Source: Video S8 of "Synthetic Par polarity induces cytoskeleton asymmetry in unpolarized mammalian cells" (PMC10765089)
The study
The authors use a designed two-component protein array, added from outside, to cluster a chosen protein at the surface of cultured mammalian cells that are normally unpolarized. In rounded cells the arrays can gather into a cap. They use this to test what individual polarity proteins, including the Par complex (Par3, Par6, the kinase aPKC), do during division.

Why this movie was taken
It is one of a set of live divisions with different proteins at the cap; a GFP-only cap is the control. Here a mouse NIH/3T3 fibroblast stably expresses GFP-aPKC and a membrane-spanning anti-GFP nanobody construct. Arrays were assembled, the cell was held in mitosis with nocodazole, then imaged by spinning disk confocal after release. One panel, probably a maximum projection. The black-red-yellow-white scale shows GFP signal (the arrays also carry GFP). The thin white line appears to be a drawn cell outline. A label marks the synthetic GFP-aPKC cap. The clock runs 00:00 to 29:30, apparently min:s. Scale bar length is not printed.

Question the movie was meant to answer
How does the cell divide relative to the position of the cap, and where does the cap signal go?

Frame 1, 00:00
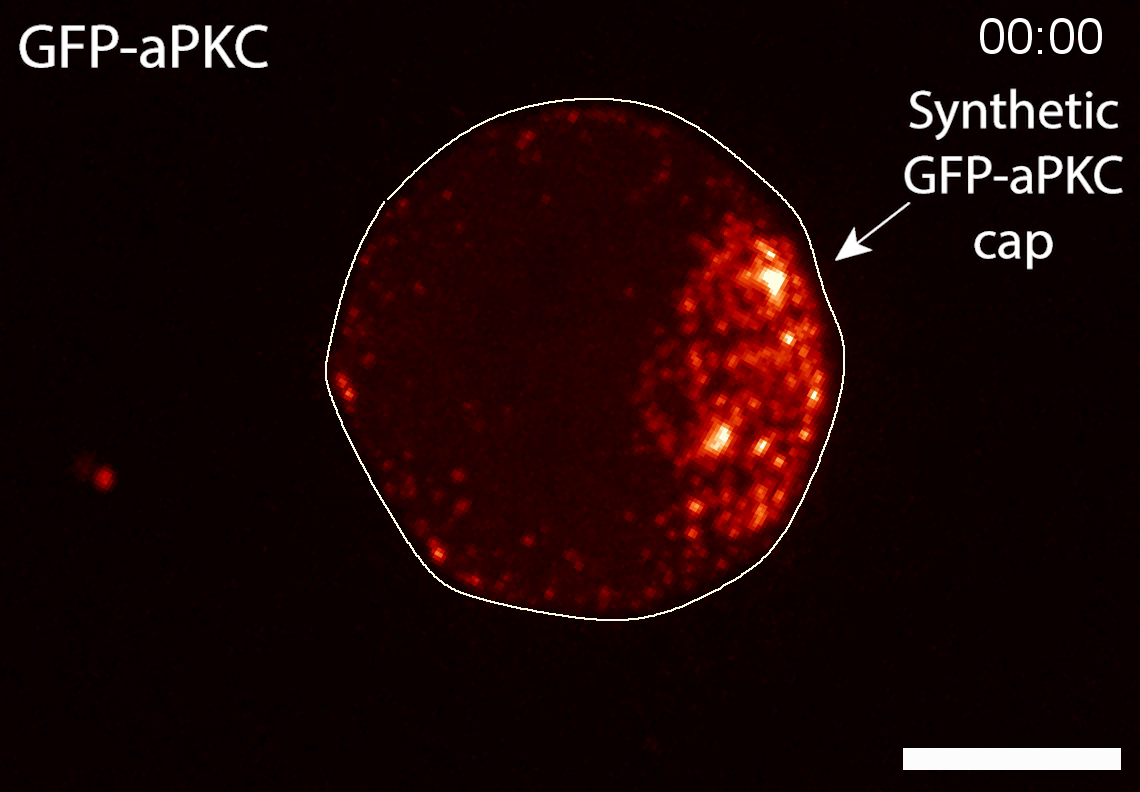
This rounded NIH/3T3 fibroblast is carrying a cortical asymmetry that it would not normally build. In polarized cells such as epithelia and fly neuroblasts, aPKC acts with Par6 and Par3 on one cortical domain, phosphorylating its substrates there and helping to set spindle orientation and how cell contents are shared. A fibroblast lacks such a domain and normally divides into roughly equal daughters. Here the membrane-spanning nanobody probably links GFP-bearing arrays outside the cell to GFP-aPKC inside, so clustering the arrays also concentrates the kinase beneath them.

The cell is now round, with no furrow, as expected just after release from the nocodazole block. GFP is concentrated on one side in a dense patch of puncta, while only sparse, weak puncta dot the remaining cortex, so polarization is strong but incomplete. The grainy texture fits many separate array clusters gathered together rather than one continuous sheet. Because the arrays also fluoresce, brightness shows where the assemblies lie, not how much aPKC they hold or how active it is.

The spindle and chromosomes are unlabelled, so the exact mitotic stage is unknown. The test is whether the division plane falls beside the cap, giving it to one daughter, or cuts through it, and whether the daughters differ in size.

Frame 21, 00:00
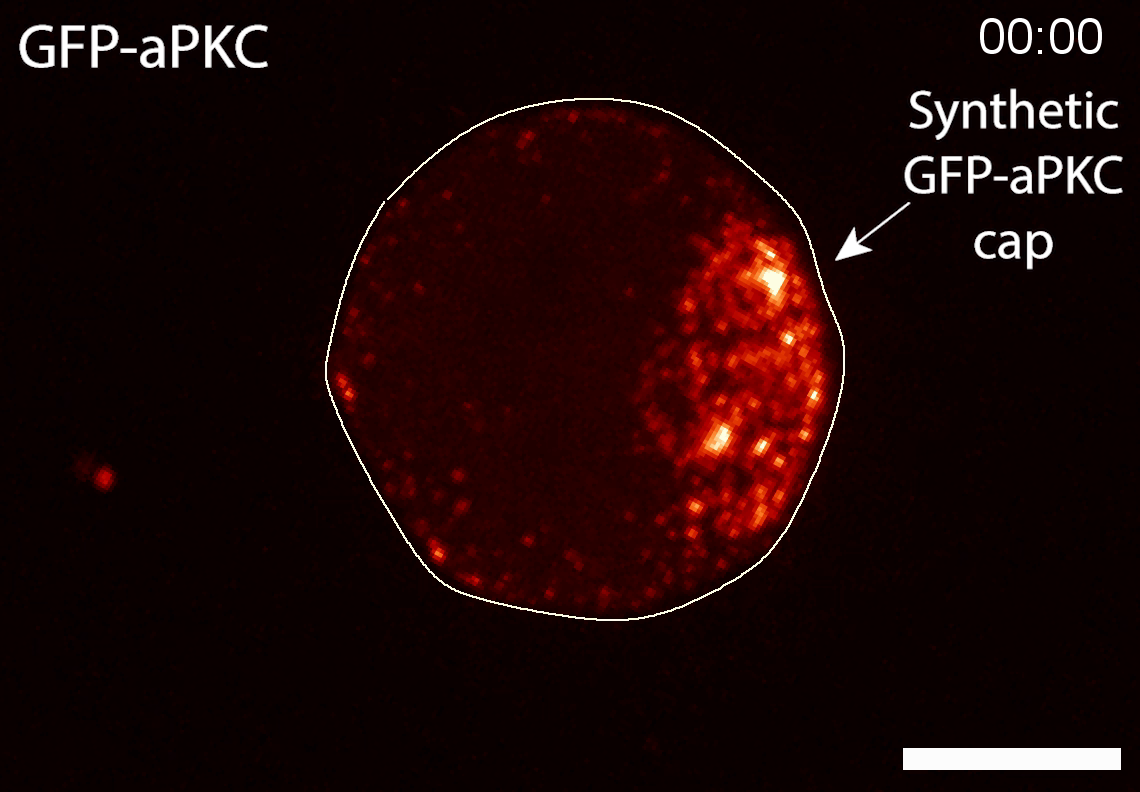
The cell has not moved on: the clock still reads 00:00, and the cap, the scattered puncta on the rest of the cortex and the rounded outline are identical to before. This is the opening time point held on screen, so no biological time has passed, and the unchanged puncta cannot be taken as evidence that the cap is stably anchored or that the cell is paused in mitosis.

It remains the starting state for the test: one side of the cortex rich in array and GFP-aPKC assemblies, the opposite side nearly bare, and no furrow yet. Whether the cap holds together, drifts or is split can only be judged once the clock runs.

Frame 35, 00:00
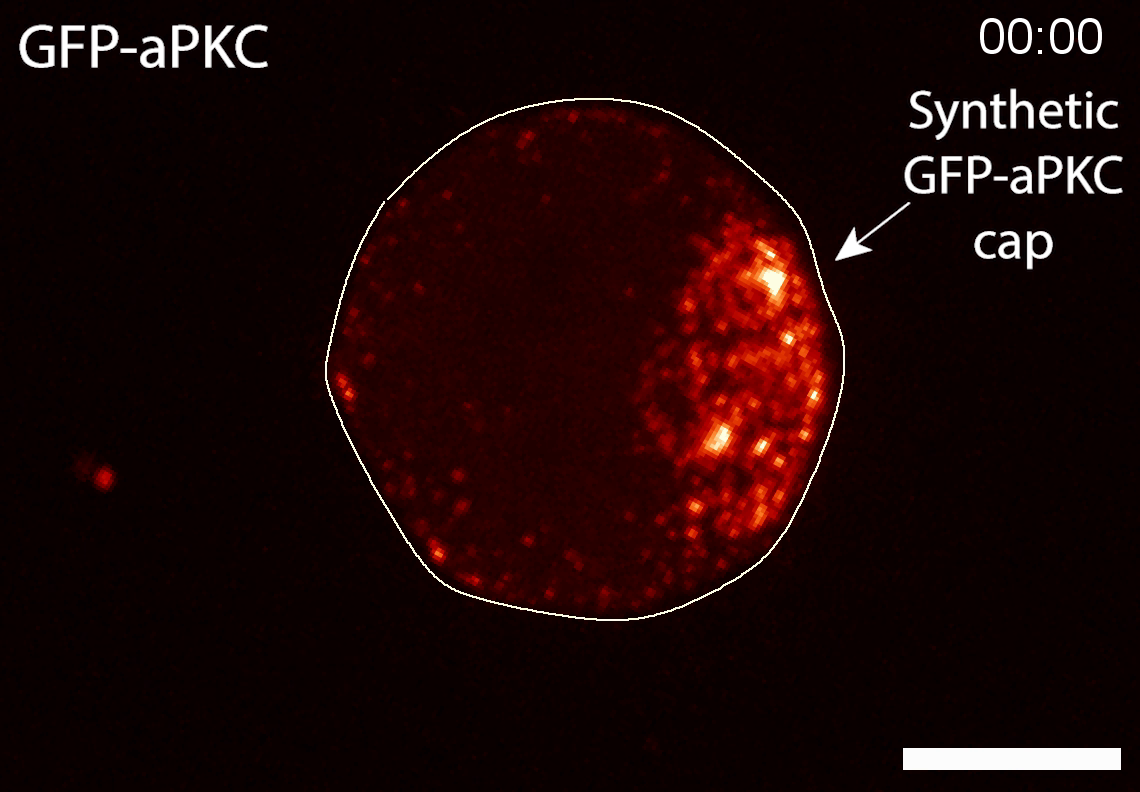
The cell is still at its starting moment: the clock reads 00:00 and every punctum, in the cap and on the sparse cortex opposite, sits exactly where it was. The opening image is still being held, so no biological time has passed, and the lack of movement says nothing about how firmly the arrays are anchored or how far mitosis has progressed.

The rounded, furrow-free cell with its one-sided array and GFP-aPKC cap therefore remains the baseline. The spot lying outside the cell is probably a stray array aggregate or debris, and should not be counted as part of the cell's cortical pool when the signal is later followed into the daughters.

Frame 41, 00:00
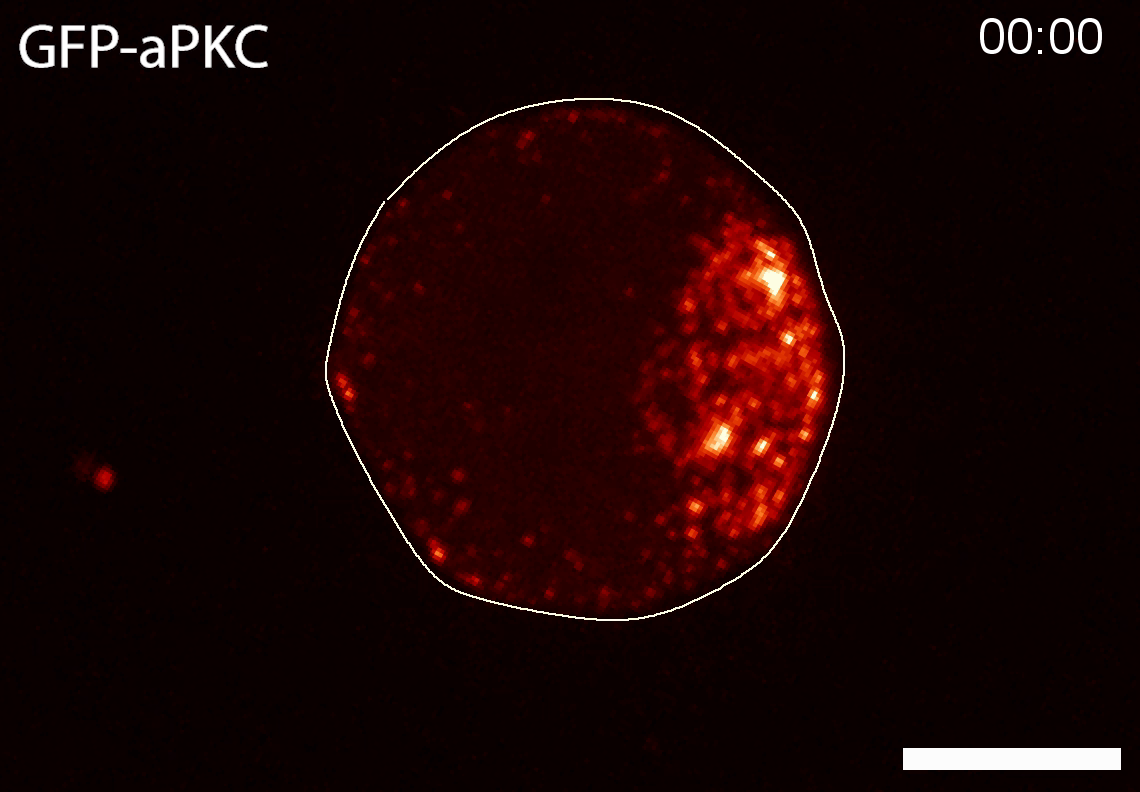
The cell has still not advanced: the clock remains at 00:00, and each punctum, both within the cap and on the sparse cortex opposite, keeps its place and brightness. Only the label naming the cap has been removed, so nothing can yet be said about how mobile the GFP-aPKC assemblies are or how close the cell is to anaphase.

The baseline stands: a rounded fibroblast with no furrow, and its array and GFP-aPKC pool heavily biased to one side.

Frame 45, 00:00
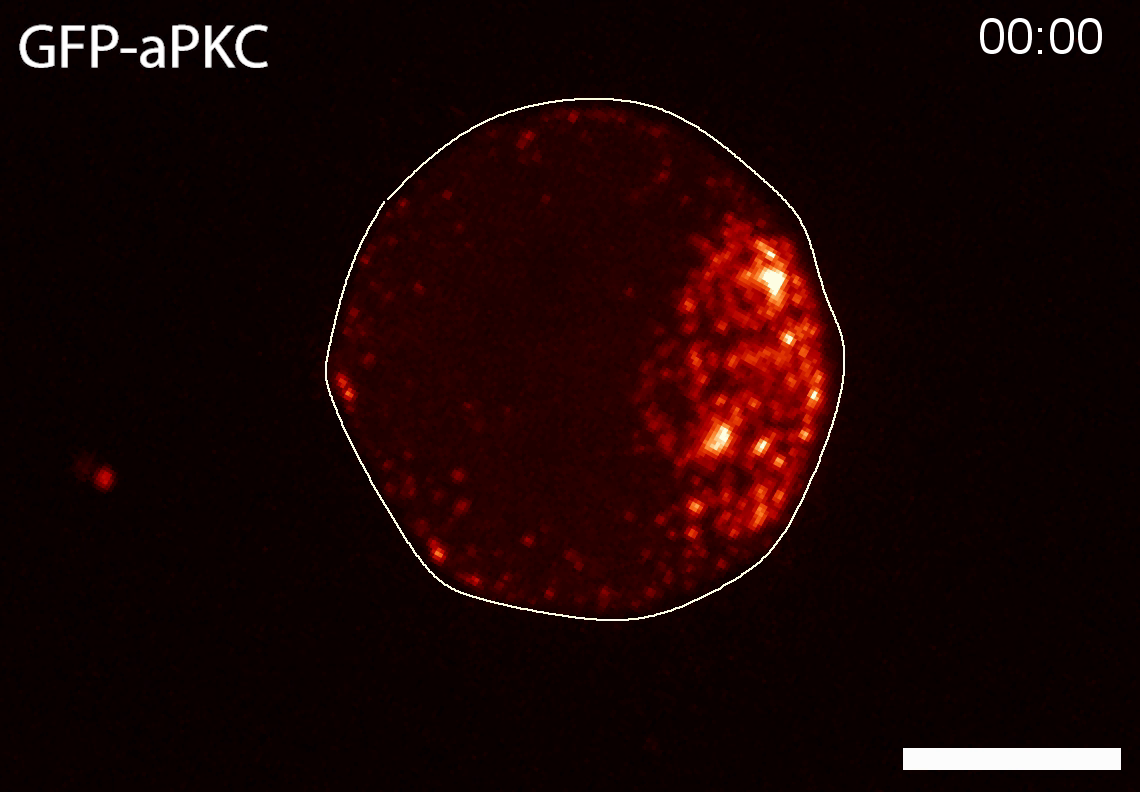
The cell has made no progress: the clock still reads 00:00, and the puncta of the GFP-aPKC cap and of the sparse cortex opposite are unchanged in place and brightness. This is the same opening time point, so it carries no new information about cap anchoring, array mobility or the approach to anaphase.

The fibroblast therefore remains at its baseline, round and without a furrow, with its array and GFP-aPKC pool concentrated on one side.

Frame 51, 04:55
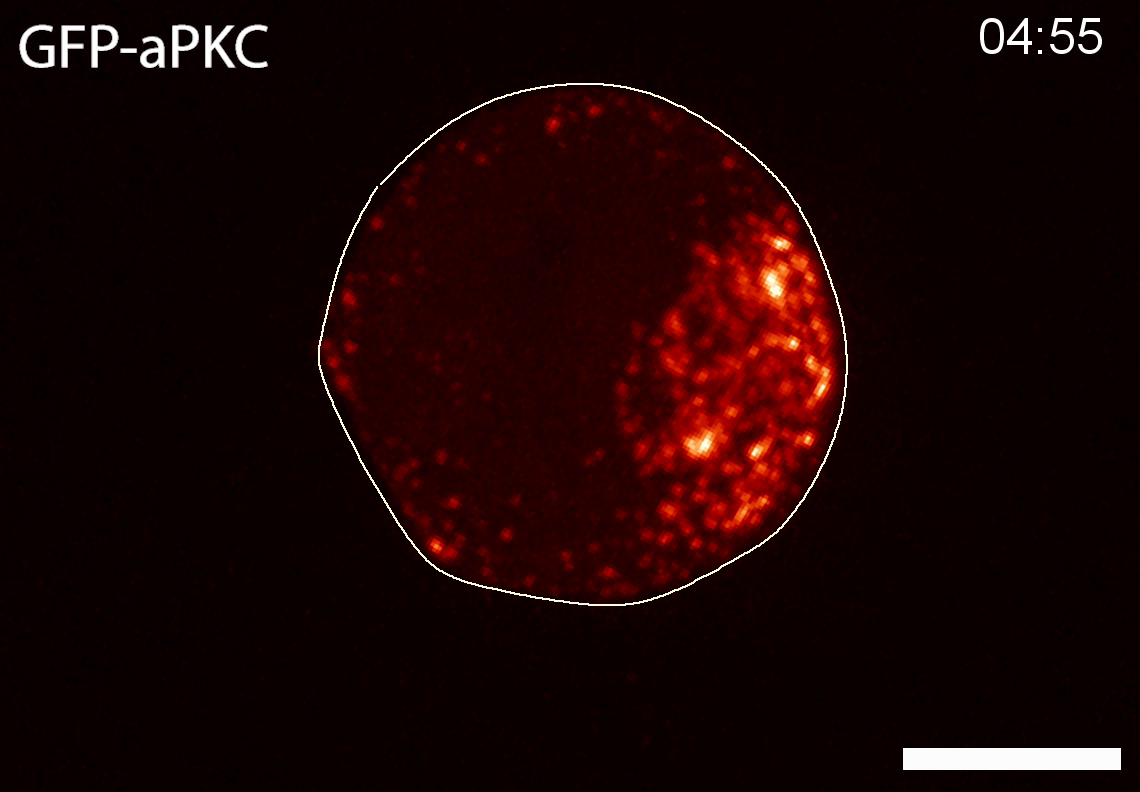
The fibroblast keeps its imposed polarity through the first five minutes of real time, so the cap is a lasting cortical domain rather than a passing cluster. The brightest array and GFP-aPKC assemblies can still be recognised and hold nearly the same arrangement, while the smaller puncta between them have shifted. This suggests that the large assemblies move little and the small ones jostle within the membrane, perhaps carried by the actin cortex beneath. The cap's inner edge reaches slightly further toward the cell middle, which could be mild spreading or a small roll of the rounded cell, since a projection cannot separate the two. The opposite cortex stays sparse, with no obvious exchange of signal.

The cell remains round, with no elongation or furrow, so it has probably not yet begun cytokinesis; its spindle is still unseen. The spot outside the cell has gone, supporting its reading as loose material.

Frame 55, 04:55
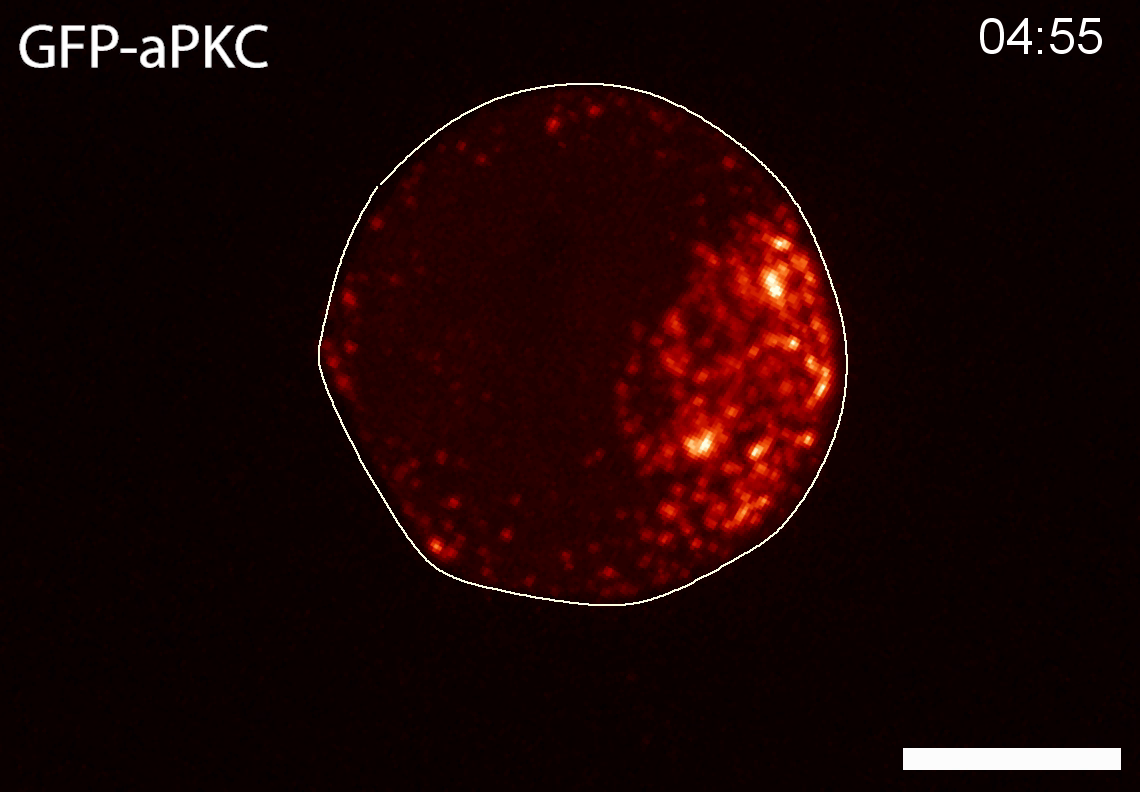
The cell has not advanced: the clock still reads 04:55, and the GFP-aPKC cap, the sparse puncta on the opposite cortex and the rounded outline are the same as before. This is one time point held on screen, so the stillness of the puncta says nothing about how firmly the arrays are held in the cortex. The earlier suggestion that large assemblies move less than small ones therefore still rests on only two time points, about five minutes apart.

The fibroblast remains polarized by its cap and has no furrow, so where the division plane will fall relative to the cap is still open.

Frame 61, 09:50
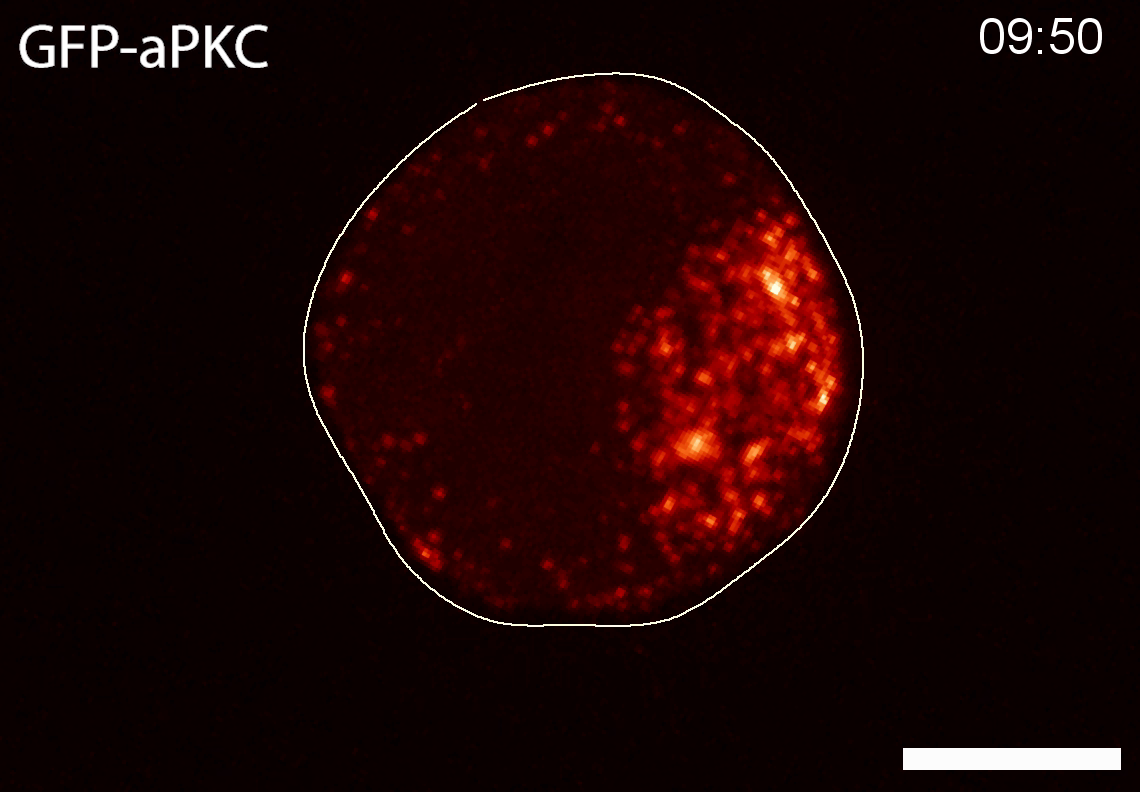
The fibroblast keeps its polarity for a further five minutes without starting to divide, probably because it is still rebuilding its spindle. After nocodazole washout, cells generally have to regrow microtubules and satisfy the spindle checkpoint before anaphase, but neither can be seen here.

A third time point strengthens the idea that large assemblies are the less mobile: the brightest clusters in the cap nearly keep their places, while the small puncta between them rearrange and one bright patch near the cap's lower end breaks up into weaker spots. Large arrays bind many nanobody anchors, which probably increases their drag or their coupling to the cortex. The cap's inner edge has advanced little further, so there is no sign of steady spreading, and the opposite cortex stays sparse.

The cell is slightly wider in both directions. The faint signal filling the cell body has widened by about 3 to 4%, less than the drawn outline, so part of the change is real, perhaps slight flattening or swelling. Growth in both directions is not anaphase elongation; there is no furrow, and the division plane remains undecided.

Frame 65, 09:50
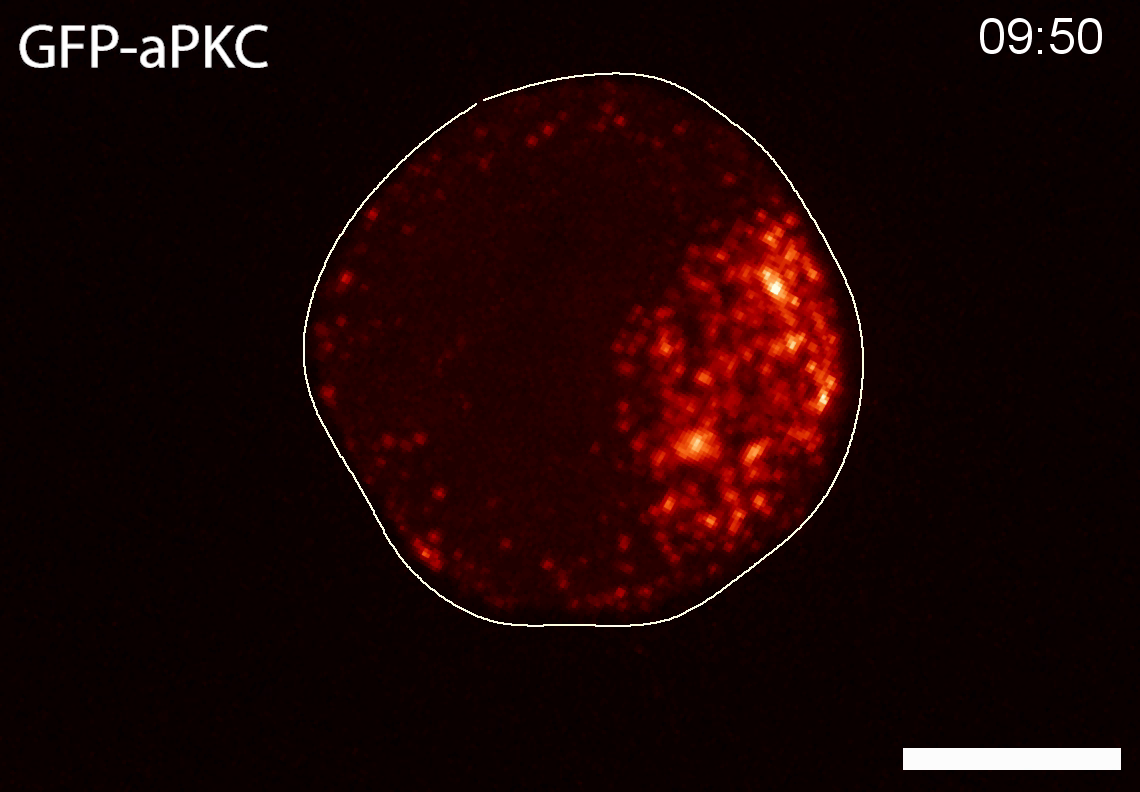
The cell has not advanced: the clock still reads 09:50, and the puncta of the GFP-aPKC cap, the sparse puncta on the opposite cortex and the outline are all unchanged. The same time point is being held on screen, so this stillness adds nothing about array mobility, and the idea that large assemblies move less than small ones still rests on three time points spread over about ten minutes.

The fibroblast therefore stays rounded and polarized by its cap, with no furrow, and whether the division plane will spare the cap or cut through it remains open.

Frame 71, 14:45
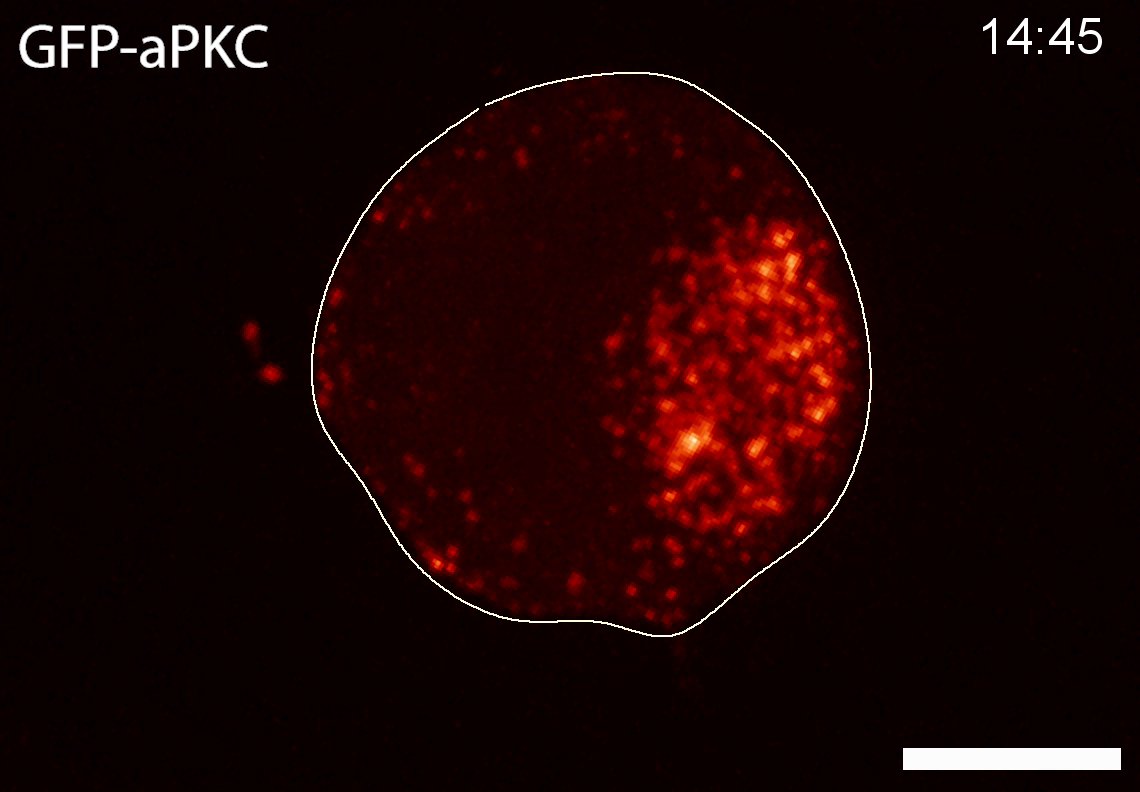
The fibroblast still holds its GFP-aPKC cap on one side at nearly fifteen minutes and shows no convincing sign of division. It has neither elongated nor formed paired indentations, so anaphase has probably not begun, although with the spindle unlabelled a checkpoint delay can only be guessed.

Within this stable domain the assemblies keep rearranging. The bright cluster in the cap's lower half and its smaller neighbour nearly hold their places, but the brightest upper cluster is replaced by several dimmer spots. That weakens the earlier idea that large assemblies are simply less mobile: some persist, while others loosen, move apart or turn relative to the projection. The cap as a whole neither spreads nor disperses, and the opposite cortex stays sparse.

The cell puts out a small bulge near the cap's lower end. Faint signal from the cell body fills it and a very faint thread continues beyond its tip, so it is a real protrusion, probably at the base of a retraction fibre, rather than a furrow. Two puncta outside the cell opposite the cap are probably loose arrays, or arrays on another thin retraction fibre.

